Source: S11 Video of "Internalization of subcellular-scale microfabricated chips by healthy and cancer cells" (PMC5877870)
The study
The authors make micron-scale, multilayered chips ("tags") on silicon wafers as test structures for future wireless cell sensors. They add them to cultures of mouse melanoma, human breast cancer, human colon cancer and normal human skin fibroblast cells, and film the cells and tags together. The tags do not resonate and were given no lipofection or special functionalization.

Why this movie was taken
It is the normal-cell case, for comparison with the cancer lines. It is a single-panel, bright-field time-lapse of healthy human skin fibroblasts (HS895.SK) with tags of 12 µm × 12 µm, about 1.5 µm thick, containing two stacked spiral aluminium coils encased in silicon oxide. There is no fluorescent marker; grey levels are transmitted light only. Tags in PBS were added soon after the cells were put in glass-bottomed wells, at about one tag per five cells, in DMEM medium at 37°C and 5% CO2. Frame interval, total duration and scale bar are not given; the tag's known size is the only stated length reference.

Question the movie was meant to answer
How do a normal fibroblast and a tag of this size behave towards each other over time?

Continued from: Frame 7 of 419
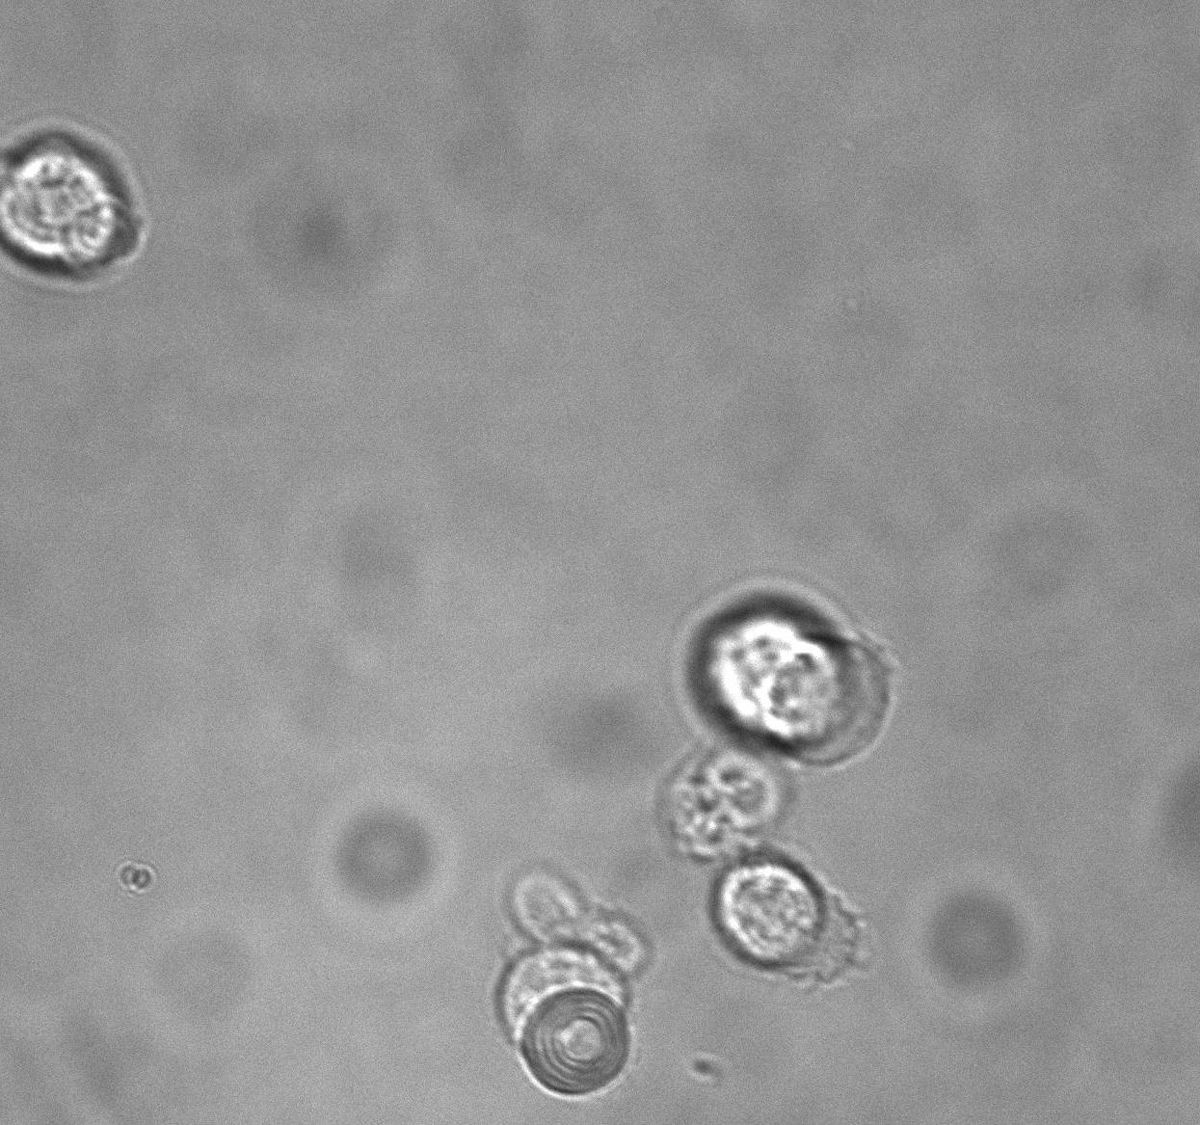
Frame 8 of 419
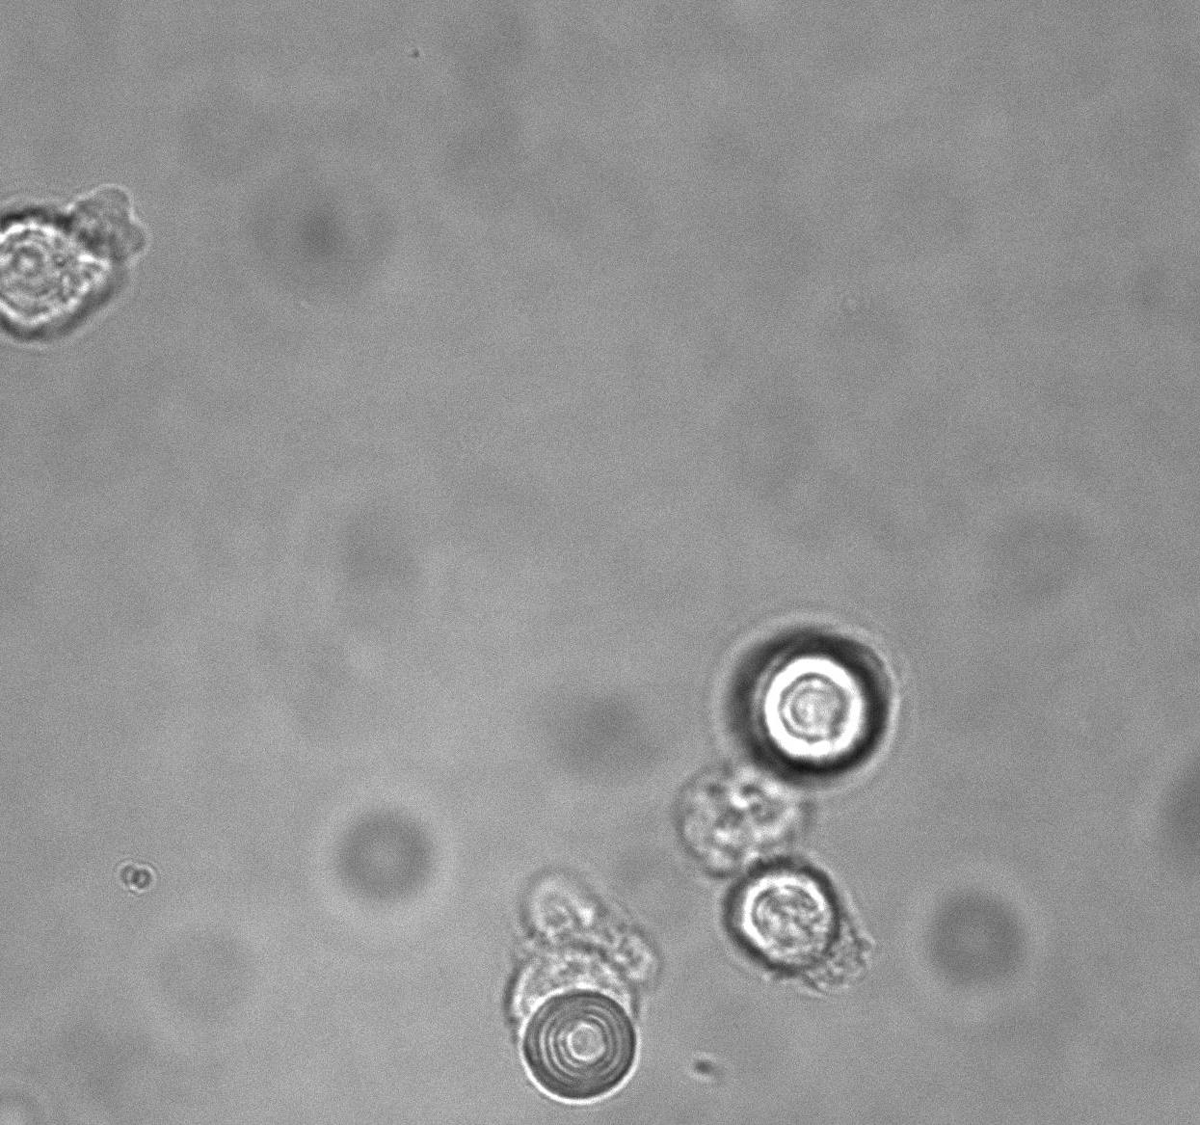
The largest fibroblast has resolved its bleb by moving its body into it. The cell's outer edge on that side stayed almost where the bleb's edge had been, while the body advanced about 5 µm and became a smooth, strongly refractile sphere. Cytoplasm probably flowed into the bulge as cortex reformed beneath the membrane and contracted behind, although rolling could look similar. The granular body and smallest cell followed the same way by progressively smaller distances, whereas the isolated cell moved differently. This graded movement favours mechanical linkage within the trio over uniform flow.

The isolated cell shifted about 7 µm and now trails a lobed, ragged protrusion near its former edge. Transient anchorage there is possible, but a collapsing bleb is equally plausible.

The tag now lies almost fully face-on and has barely moved, still overlapping its cell. The lobes opposite have become granular and irregular, so membrane remodelling continues there, while roughly half the tag's rim remains uncovered: contact persists without visible uptake.

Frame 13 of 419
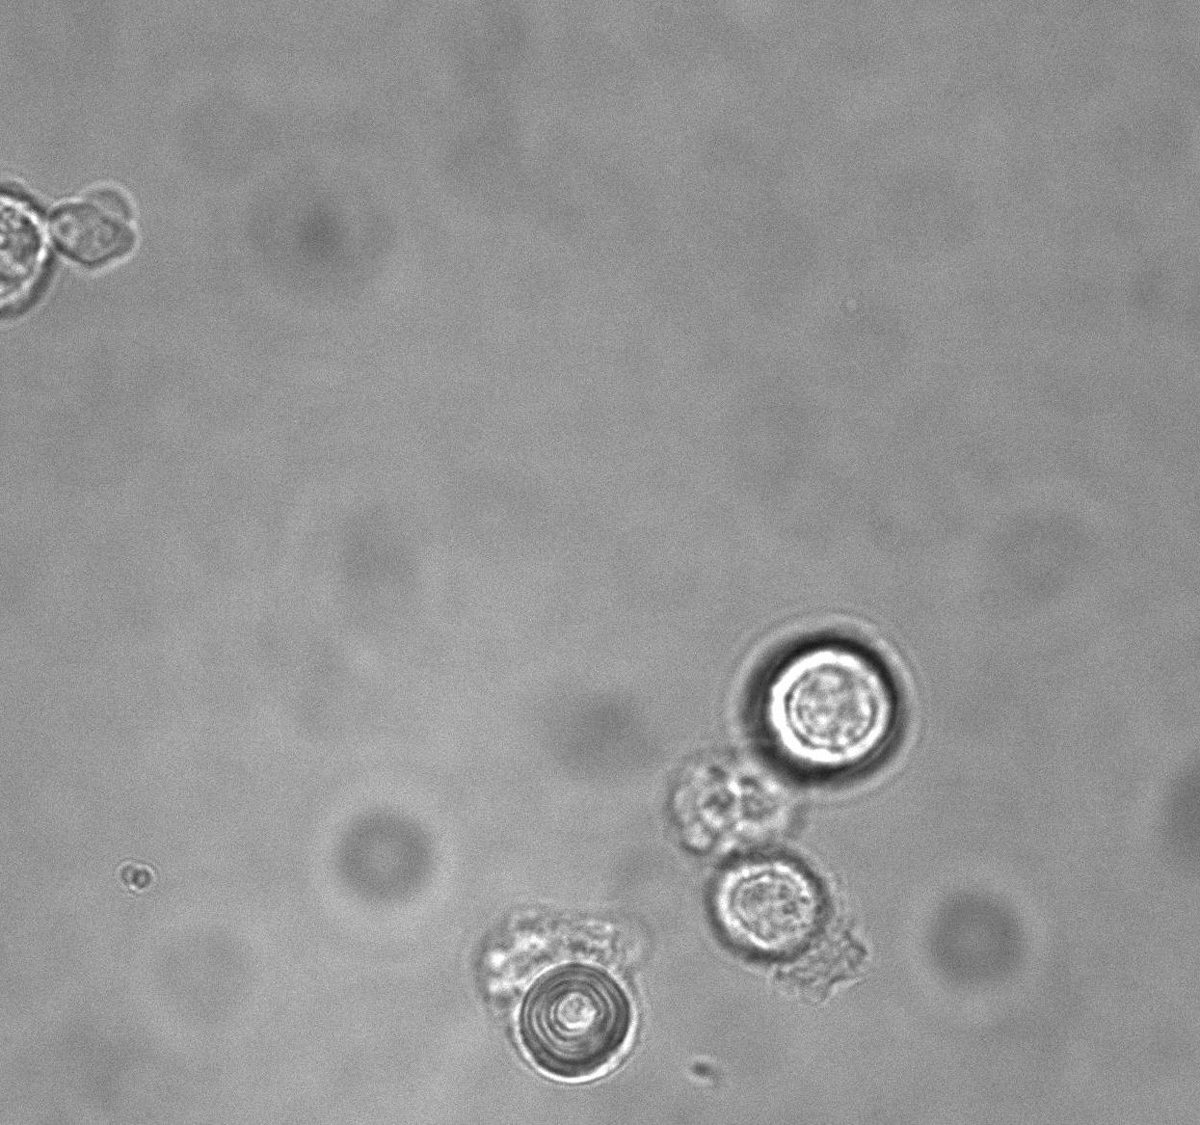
The tagged fibroblast is contracting and remodelling against its plate. Its two distal lobes have merged into one broad, granular cap, while the tag moved about 3 µm toward them and now covers more of the body. Tag and far cell edge are roughly 5–6 µm closer, and the cell is slightly wider. Cortical shortening with the face still bonded would do this, as would rolling beneath or over the tag. The tag's outer rim still appears free of cell body, so overlap is greater but uptake is not shown.

The isolated cell's protrusion has persisted almost in place as the body withdrew, becoming a rounded lobe on a narrow neck with its own clear bleb. I earlier thought a collapsing bleb equally plausible; persistence now favours a pressurised, perhaps anchored lobe.

The smallest cell moved about 2 µm away from its fringe tip, which stayed nearly put and widened, suggesting a ruffle or early attachment. The largest cell bulged briefly and rerounded. None has truly spread.

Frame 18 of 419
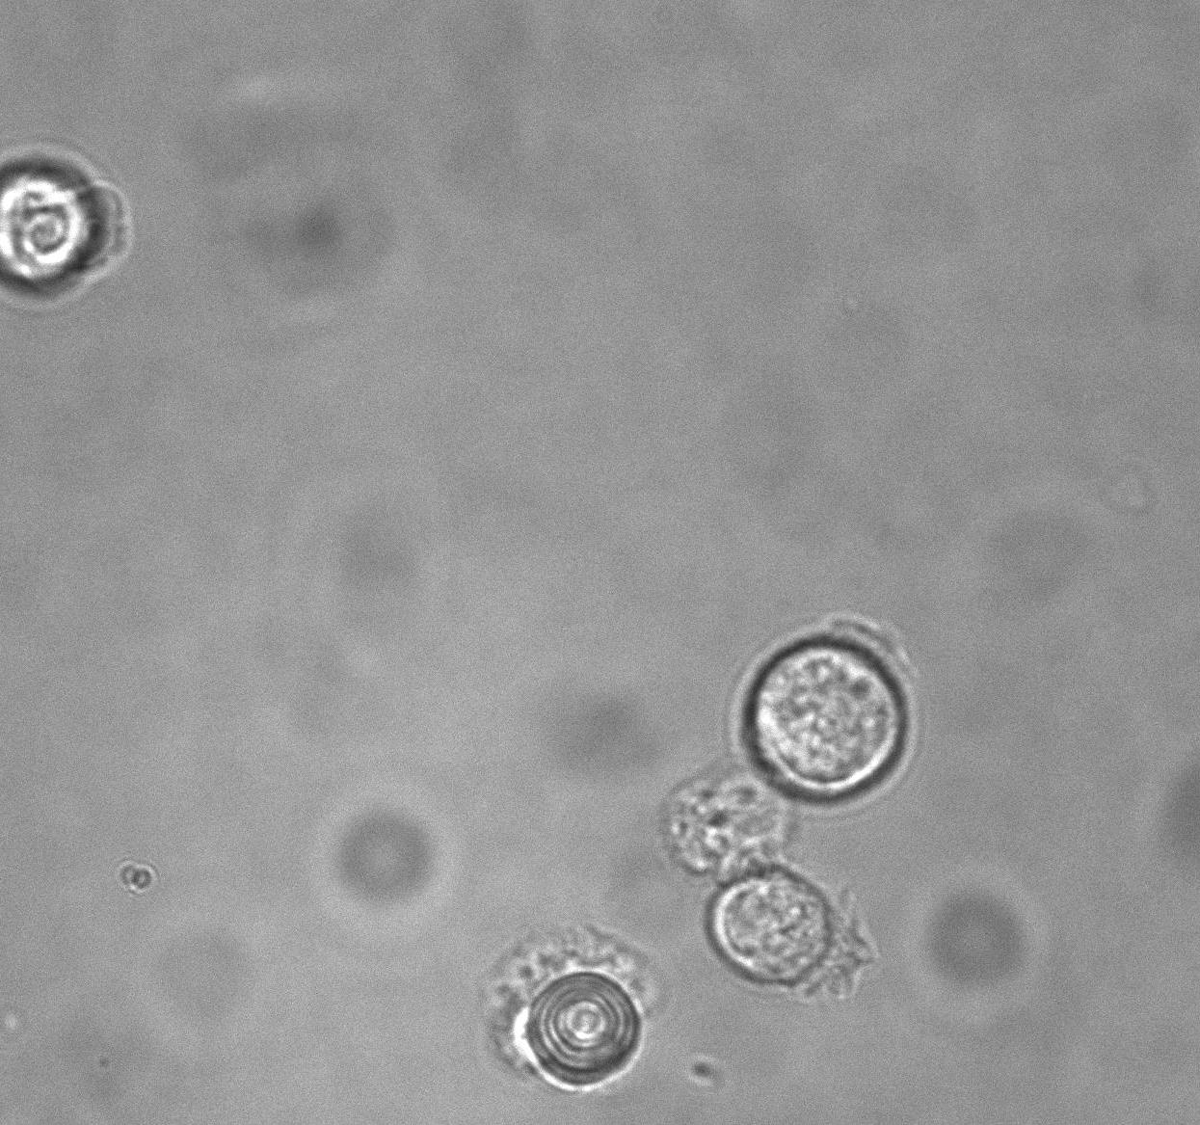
The tagged fibroblast is extending thin cytoplasm around its plate instead of pulling further over it. Its lumpy cap has become a low, scalloped, granular skirt that borders about half the tag and reaches down one flank, where debris-sized gaps are no longer clear. The tag moved only 1–2 µm. This could be early spreading or actin-driven wrapping, but a cell flattening beneath the tag would look the same. The far rim still lacks a skirt, so uptake is not shown.

The largest cell has lost much of its bright refractile ring and shows its granules across a wider area, with almost the same outer width. Fixed debris stayed equally sharp and the isolated cell became more refractile, so this cell probably settled lower or softened its curvature. A thin, layered membrane fold has appeared and stayed at its outer edge.

The isolated cell's lobe sank step by step from a round knob on a neck to a thin, layered cap, while the body shifted back toward it by about 5 µm. That looks like a pressurised lobe being reabsorbed as cortex contracts, which weakens the case for anchorage, although the body could also be covering it. The smallest cell keeps its ragged fringe, favouring a ruffle over a bleb.

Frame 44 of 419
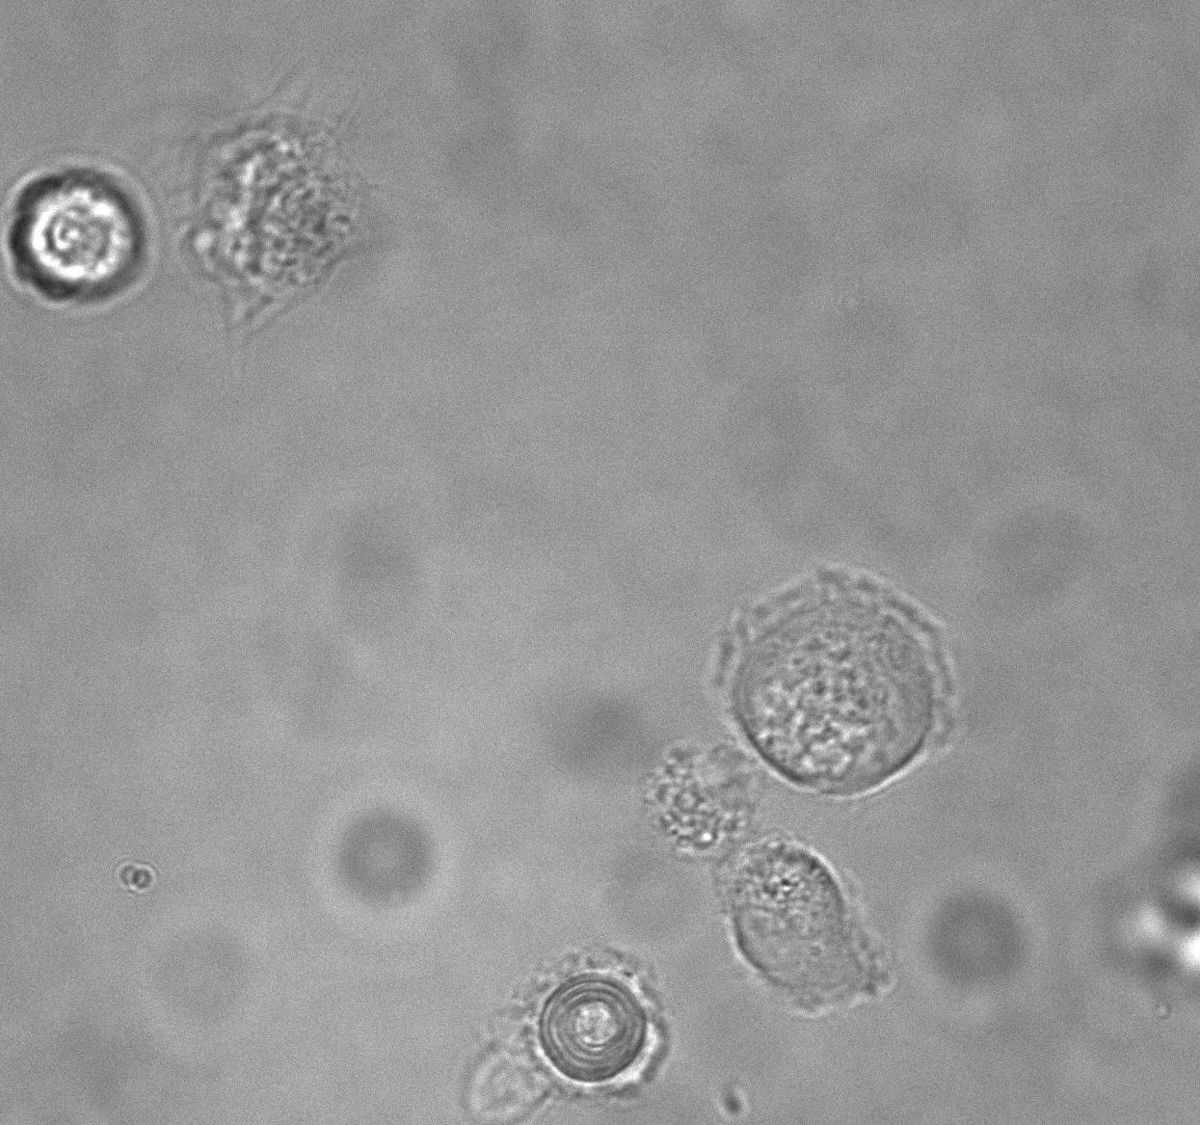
The fibroblasts are now moving from rounded to spreading, as adhesion and actin protrusion begin to overcome cortical tension. The largest has lost its refractile ring, widened from about 17 to 21 µm, and gradually built a scalloped, ruffled margin around most of its edge, except beside the granular body. The smallest has flattened and elongated, with ruffles around its earlier fringe: that fringe was the start of a spreading edge.

The tagged cell now borders nearly the whole tag rim, including the side that was bare, while the tag moved only 1–2 µm. A cell spreading beneath a plate would look like this, and so would wrapping, so uptake remains unproven. A smooth, pale lobe, probably a bleb, has grown from one flank.

The isolated cell repeatedly bulged and rerounded, and its lobe vanished, so my anchorage reading was probably wrong. A granular cell with thin spikes, filopodia or retraction fibres, has moved in beside it. The tag has not prevented its cell from extending, though tag-free neighbours spread too.

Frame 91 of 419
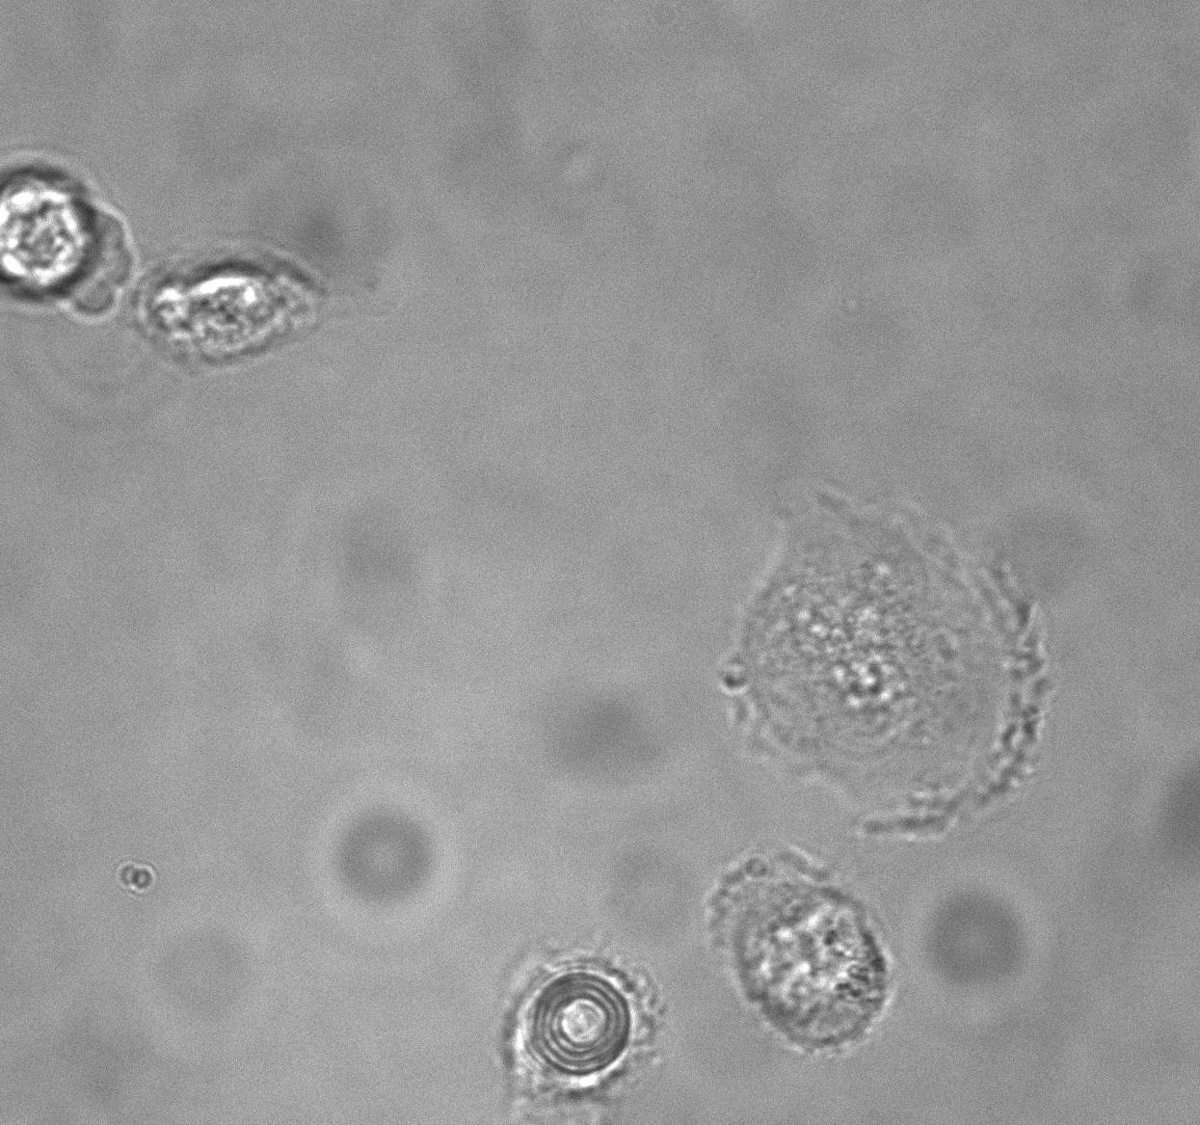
The largest fibroblast has moved from all-round spreading to a polarised shape. Its outline has roughly doubled in area and thinned enough to show granules throughout. Its ruffles gather along the edge facing away from the former trio, while the opposite edge has barely moved. Actin assembly is probably concentrated at that front, with adhesions holding the quieter side.

The smallest cell is less settled: its ruffled fringe swung round from its lower-outer side, so its polarity was still changing. Then, over about four frames, the granular body moved onto it. Two overlapping outlines became one larger, brighter, granular body, ruffled on the side where the granular body had been. The granular body may now lie over or under this cell, or have been engulfed by or fused with it; bright field cannot tell which, but it was not seen to detach.

The tagged cell keeps a ruffled skirt around the tag, which shifted only 1–2 µm, and its pale lobe has largely given way to granular cytoplasm. Attachment holds, but uptake remains unproven.

The spiky cell quickly lost most of its spikes and contracted into a spindle, now almost touching the isolated cell, which still blebs without spreading. Slow spreading therefore does not require a tag.

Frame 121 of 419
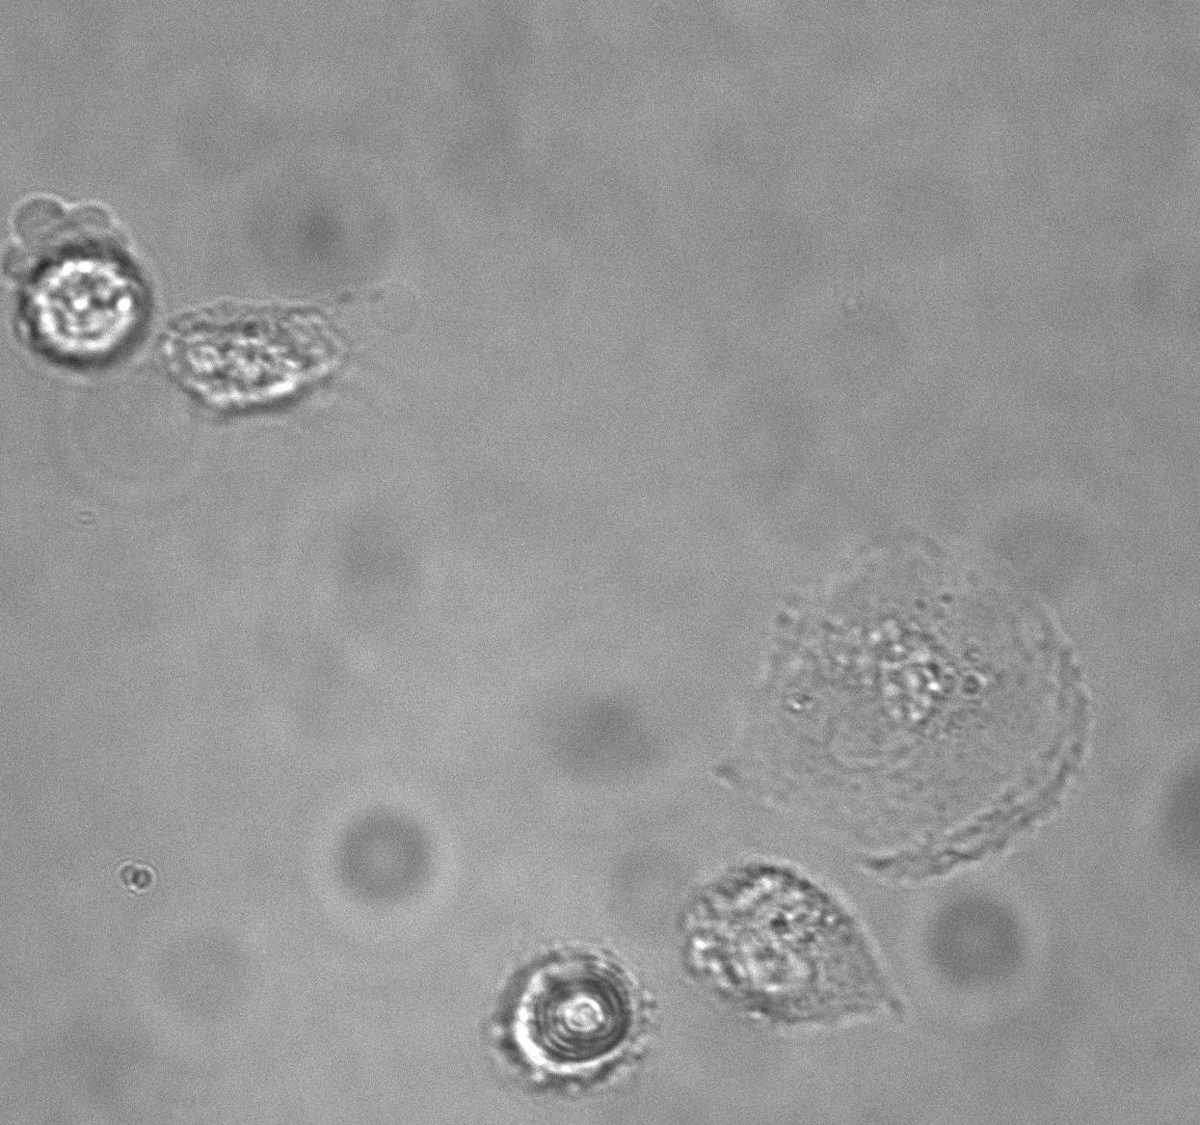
The largest fibroblast is now crawling, not just polarised. Its ruffled front advanced about 5 µm while the opposite upper edge drew in and the granular cell centre followed, leaving a pointed corner that is probably still adherent. A small dark body appeared at the front and travelled about 8 µm inward; it could be a macropinosome or surface debris carried by retrograde actin flow.

The smallest cell kept its fringe until its body moved about 5 µm into it, drawing out a tapered tail at the other end. Front adhesion and rear contraction probably now outcompete its earlier changing polarity.

The tagged cell withdrew its lower lobe and became compact, with a short scalloped rim. Its tag barely moved, but its coils now look off-centre, so it has probably tilted as the cell thickened beneath or around it. Uptake remains unproven.

The tag-free cell still blebs on changing sides. The spindle swings about a nearly fixed thin tip, suggesting one anchored end.

